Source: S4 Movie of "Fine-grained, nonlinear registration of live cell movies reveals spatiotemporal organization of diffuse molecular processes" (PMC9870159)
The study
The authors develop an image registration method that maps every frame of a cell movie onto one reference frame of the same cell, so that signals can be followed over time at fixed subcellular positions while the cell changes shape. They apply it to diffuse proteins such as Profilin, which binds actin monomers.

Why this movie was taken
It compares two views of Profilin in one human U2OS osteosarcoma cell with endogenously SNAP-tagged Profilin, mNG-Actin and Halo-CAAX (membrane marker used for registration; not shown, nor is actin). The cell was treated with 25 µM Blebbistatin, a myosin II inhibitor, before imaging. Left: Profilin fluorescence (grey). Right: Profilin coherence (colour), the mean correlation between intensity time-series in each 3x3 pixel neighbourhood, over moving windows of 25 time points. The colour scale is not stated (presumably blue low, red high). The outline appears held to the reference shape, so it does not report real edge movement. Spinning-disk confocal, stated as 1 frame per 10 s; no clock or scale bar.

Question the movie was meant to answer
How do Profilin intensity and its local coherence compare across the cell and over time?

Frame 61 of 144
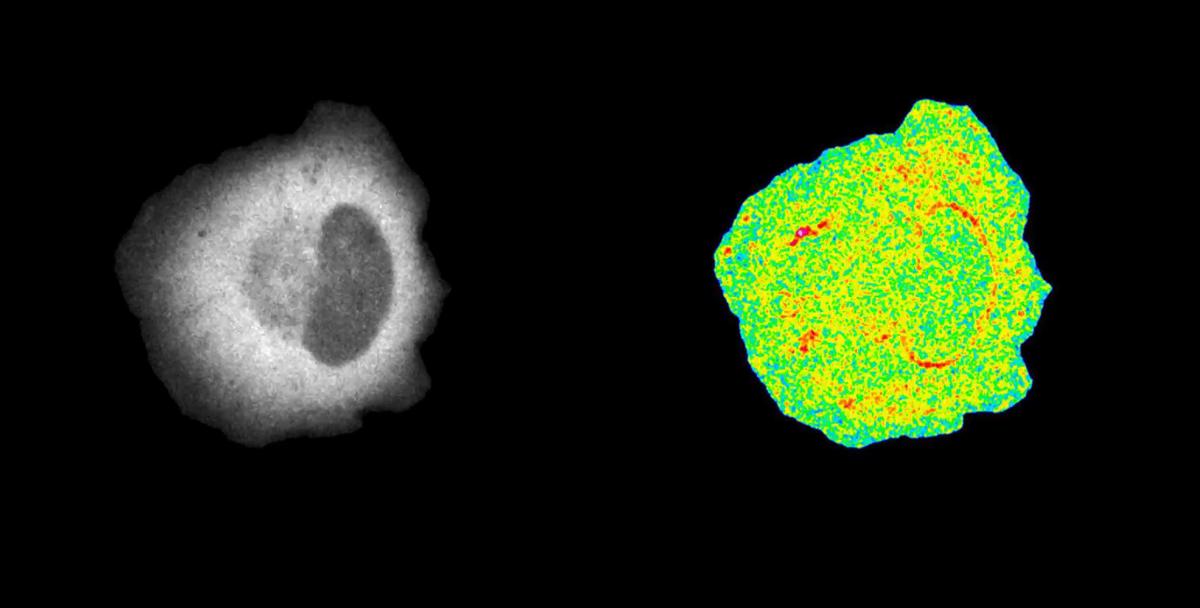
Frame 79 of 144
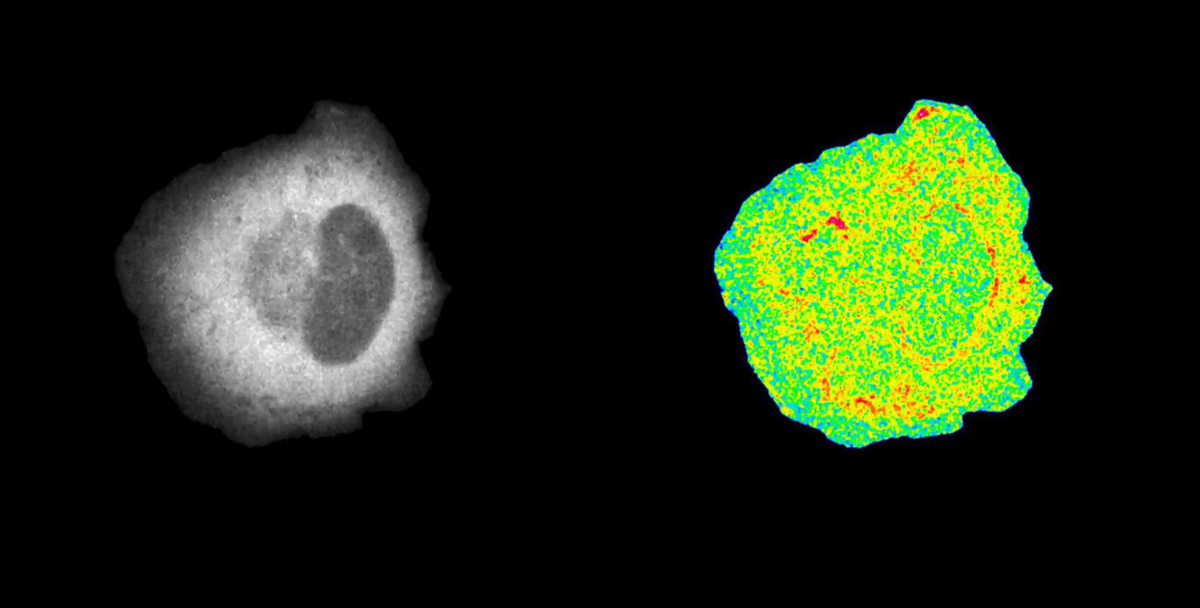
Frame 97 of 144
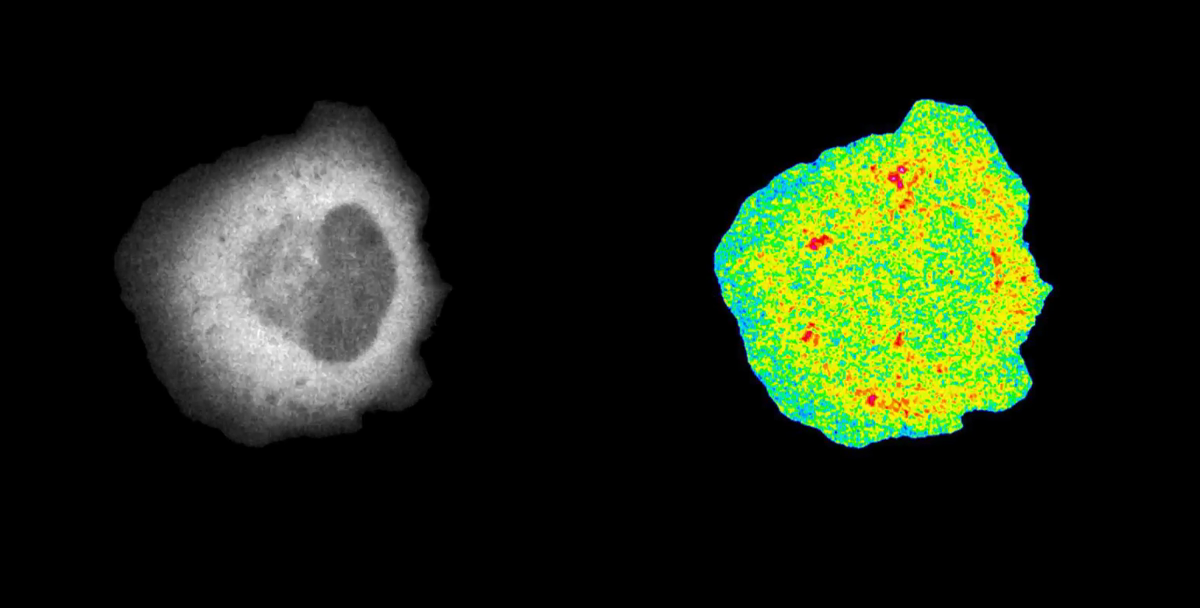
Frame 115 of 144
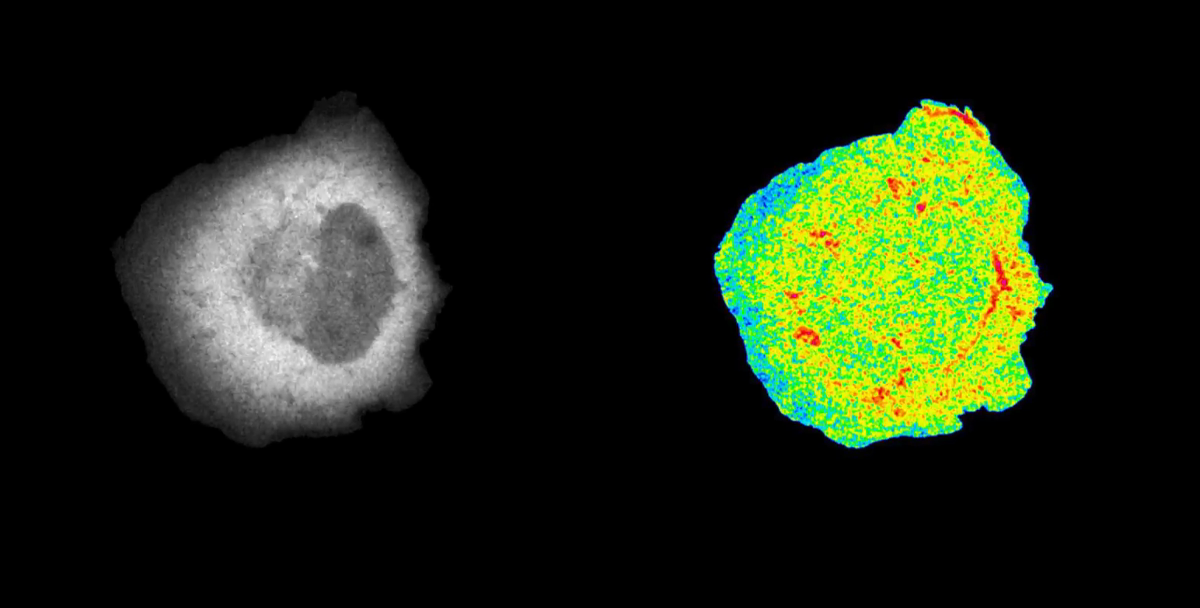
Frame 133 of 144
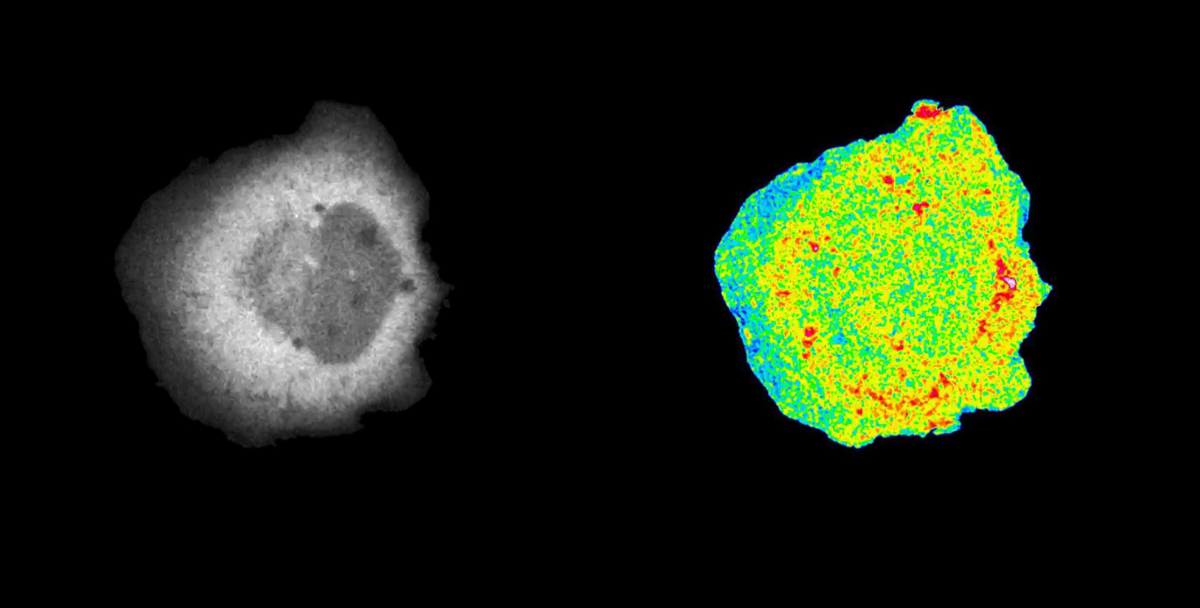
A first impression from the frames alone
A persistent Profilin-rich spot sharpens into a short rod where the nuclear indentation closes. Seen: a bright spot appears at the nucleus-organelle boundary by about frames 54-58. It stays close to that place, and from about frame 119 it is a short, sharp, obliquely oriented rod, still present in frame 144. It is brighter than both the organelle area and the nucleus, and it has no lasting strong coherent patch. The earlier notes do not mention it. Diffusion should erase a free cytosolic gradient within seconds, so about 15 minutes of persistence needs either binding or a geometrically held pocket. Possible causes are cytoplasm trapped in the closing nuclear fold, a gap between Golgi stacks, Profilin or actin at the centrosome or a short cilium, or a small Profilin-containing actin rod. The choice is inference. The missing coherence shows that steady accumulation can be invisible to the coherence map.

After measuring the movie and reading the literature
Lasting Profilin-bright rod beside a dented nucleus
In one cell, a small bright streak of the actin-binding protein Profilin lies beside a dent in the nucleus and becomes a sharper rod late in the movie, but patches of ordinary cytoplasm are as bright or brighter at every time checked, so a pocket of cytoplasm is the simplest, though untested, explanation.

The tests that would settle what this streak is cannot be run here: the movie has no volume marker, actin, membrane or centrosome channel, and no other opened movie shows Profilin intensity. So the structure is seen, and its cause is untested, in one cell.

What is seen: a bright oblique streak at the border of the nucleus and an organelle-rich area. A line filter there beats four control regions in 18 of 20 windows and all 27 same-size cytoplasm boxes in 19 of 20, but a second bright spot beside the nucleus in only 16 of 20. It reaches 27-28 in the last two windows, above everything compared. It is wider than a single-pixel speck.

The first reading needs correcting. The streak is already present, faintly, in the first frames. It hardly accumulates: corrected for dimming it gains about 5% by frame 50 and then stays flat while the organelle area darkens from 181 to 162. Much of its emergence is background falling. Coherence there is indeed ordinary, 0.44-0.48, but this is therefore a poor example of accumulation hidden from the coherence map. The notch shallows early and then fluctuates, so its closure is not shown to make the rod.

The main comparison is with open cytoplasm, and it cuts both ways. In 20 of 20 windows some cytoplasm boxes, 2-13 of 27, are as bright or brighter, and the second spot is in 19 of 20. Yet the rod beats the median box in 20 of 20 and mean cytoplasm by 8-18%. Ordinary cytoplasm suffices; mild enrichment is not excluded. A region of greater accessible volume can last without binding or sealing (inference). A focus or flattening change may help: nucleus/cytoplasm rises from 0.53 to 0.66 and cytoplasm texture sharpens late.

The chief rival is the centrosome. PMC7668531 shows Profilin 1 there in fixed, extracted cells. Position, stability and a two-lobed look at frames 91-108 fit. Actin aggregates are also possible: other treated cells have juxtanuclear actin spots, but coherence at such spots in S7 was raised only after symmetry breaking.

The paper calls this Profilin signal diffuse; Fig 5b, apparently this cell, marks no rod, and neither does the rebuttal. Another Profilin cell in S1 Fig has a small bright nick by the nucleus but no clear rod. My reading: a cytoplasmic pocket, about 55%; low interest unless the unshown channels say otherwise.

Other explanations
1) Centrosome/pericentriolar Profilin, centriole pair or short cilium, about 0.22. For: juxtanuclear position, stability, two-lobed look at 91-108, above-average brightness, Profilin 1 known at centrosomes (PMC7668531). Against: known signal was shown after extracting soluble Profilin; the rod is broad for a cilium; cytoplasm matches its brightness. Untested: no marker.
2) Actin/Profilin rod or aggregate, about 0.1. For: persistent juxtanuclear actin spots in two other treated cells (S6; S1/S7 show what looks like one cell). Against: those are rounder spots; S7 Profilin coherence at the brightest 1% actin pixels is raised after symmetry breaking (0.50 vs 0.40, 0.48 vs 0.39) but not before (0.41 vs 0.45, 0.43 vs 0.43). Untested: actin not shown for this cell.
3) Focus shift or cell flattening as the main cause of sharpening, about 0.1 alone, about 0.5 as contributor. For: nucleus/cytoplasm 0.53 to 0.66 and fine cytoplasm texture 0.61 to 0.89 late, nucleolus-like dark areas and vesicles sharpen too. Against: organelle texture barely changes (0.91-1.02).
4) Registration distortion or camera defect, about 0.03: only registered frames exist, so length and angle may be warped; but it is broader than a speck and turns.
5) Noise: rejected late; not excluded in windows 8 and 64.

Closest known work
Nearest opened: PMC7668531 (keyword passages), profilin 1 in one or two centrosomal spots co-labelled with gamma-tubulin, and citrine-profilin after digitonin. Same: discrete juxtanuclear Profilin. Differs: fixed, extracted mouse B16 cells with a marker. Left as new: only a live, unextracted, elongated, long-lasting Profilin-bright streak in one human cell, identity unknown.
Abstract openings only, not opened: PMC9243388 (nuclear invaginations and folds), PMC4802043 (centrosomal actin tethering to the nucleus, lymphocytes), PMC11316047 (profilin 1 inside mitochondria). None describes this rod.

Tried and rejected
First appearance at 54-58 (streak earlier). Steady accumulation (about 5% corrected rise by frame 50, then flat). Outside the cytoplasm range (boxes match it in 20/20 windows). My own first statement that it was never brighter than cytoplasm: withdrawn as too strong, since it beats mean and median cytoplasm. My own statement that it was clearly separate from about frame 29-50 onward: withdrawn, since it falls below a control region at window 64. Box maxima in a check were undefined at image edges and rerun in a check. Discarded: late nuclear areas in a check (mask merges) and rod lengths at the fit bound before about frame 100. Repeat in other movies not testable.

